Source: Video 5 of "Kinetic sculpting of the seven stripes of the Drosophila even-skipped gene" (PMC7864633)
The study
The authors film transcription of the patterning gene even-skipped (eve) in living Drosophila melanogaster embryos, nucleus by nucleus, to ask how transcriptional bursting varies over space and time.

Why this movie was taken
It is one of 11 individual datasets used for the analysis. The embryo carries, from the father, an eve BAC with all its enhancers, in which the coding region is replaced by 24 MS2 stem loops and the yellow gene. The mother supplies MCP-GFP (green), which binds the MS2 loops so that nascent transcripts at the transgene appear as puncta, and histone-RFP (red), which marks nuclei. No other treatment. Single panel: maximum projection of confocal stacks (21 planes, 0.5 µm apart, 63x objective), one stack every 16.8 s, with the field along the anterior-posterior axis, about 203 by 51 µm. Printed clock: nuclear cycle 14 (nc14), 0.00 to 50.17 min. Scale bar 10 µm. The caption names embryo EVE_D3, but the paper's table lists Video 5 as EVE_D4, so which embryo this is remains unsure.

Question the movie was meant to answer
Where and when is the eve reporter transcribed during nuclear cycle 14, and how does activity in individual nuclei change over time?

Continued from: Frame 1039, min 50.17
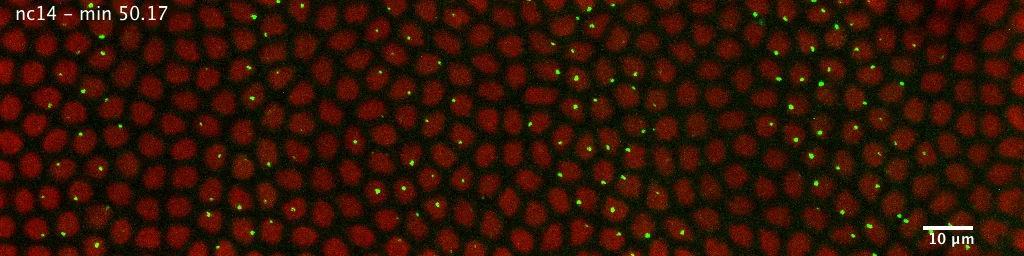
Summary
A fly embryo patterns eve by letting enhancers set where a promoter may fire, while bursting decides when each one does. At 0 min a mitotic wave was finishing, and by 3.77 min nuclei were back in interphase without convincing MCP-GFP puncta. The first persistent puncta came at 4.06 and 4.35 min. Loci then started one nucleus at a time, reaching about 60 by 9.57–11.89 min and 90 by 15.95, in a broad domain covering the denser half and middle. From about 20 min activity thinned in some zones and began at the sparser end. By about 25–26 min active nuclei clustered at five positions, and by 31.90 five bands stood between mostly silent nuclei and persisted to 50.17. Within them, neighbours stopped and started at different times, while nuclei slowly flowed through the bands. Local activators and gap repressors probably position the bands, but neither was imaged. Each punctum sums many polymerases, so it rises and falls over minutes.

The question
The movie answers this partly. It clearly shows eve transcription starting in scattered nuclei (6.09), broadening patchily (11.89), then occupying five stripes (31.90, 50.17). Individual loci also clearly vary: one started at 20.88 and was gone by 25.23, and another was undetectable at 48.14 but bright again by 50.17. These histories favour discontinuous firing over steady output. However, the movie does not give burst rates, durations or sizes, which require a model of how long polymerases stay on the gene. Weak loci may be missed, and the causes of silence are inferred. This panel carries no positional landmarks, but its active nuclei match the paper's promoter-state movie for EVE_D4 and not the one for EVE_D3. By that movie's stripe coding the bands are probably stripes 3 to 7, with the denser end anterior and the sparser end, where activity built up late, stripe 7.

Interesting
1. The stripes move through the nuclei. From about 16 to 50 min, denser-end nuclei slide nearly 20 µm toward the middle, yet the band there shifts only about 3 µm after 26 min. The sparser-end band moves more than 10 µm toward the middle while its nuclei make little net movement. In every band, nuclei newly on by 50 min lie nearer the denser end than those that stopped. Changing gap-repressor borders could cause this; similar anterior shifts plus nuclear flow are known in fixed embryos (PMC1794437). Sure of the movement, fairly sure the shift is not chance. Test: film eve-MS2 with a tagged gap repressor in the same nuclei.

2. First onset roughly followed mitotic order. The sparser end divided first and had the first punctum, while the outermost denser end divided last and started only at about 7 min. Time since division could explain this, but early loci were few and scattered. Unsure. Test: align each nucleus to its own anaphase in many embryos and compare single-enhancer reporters.

3. Nuclei enlarge by about a quarter in area between 6.09 and 26–32 min and become less round, then narrow again by 50.17. Crowding and cellularization probably contribute; the accompanying dimming of histone-RFP may be bleaching, since the MCP-GFP background falls as well. Sure of shape, unsure of cause. Test: image membranes and nuclear volume, with a bleaching control.

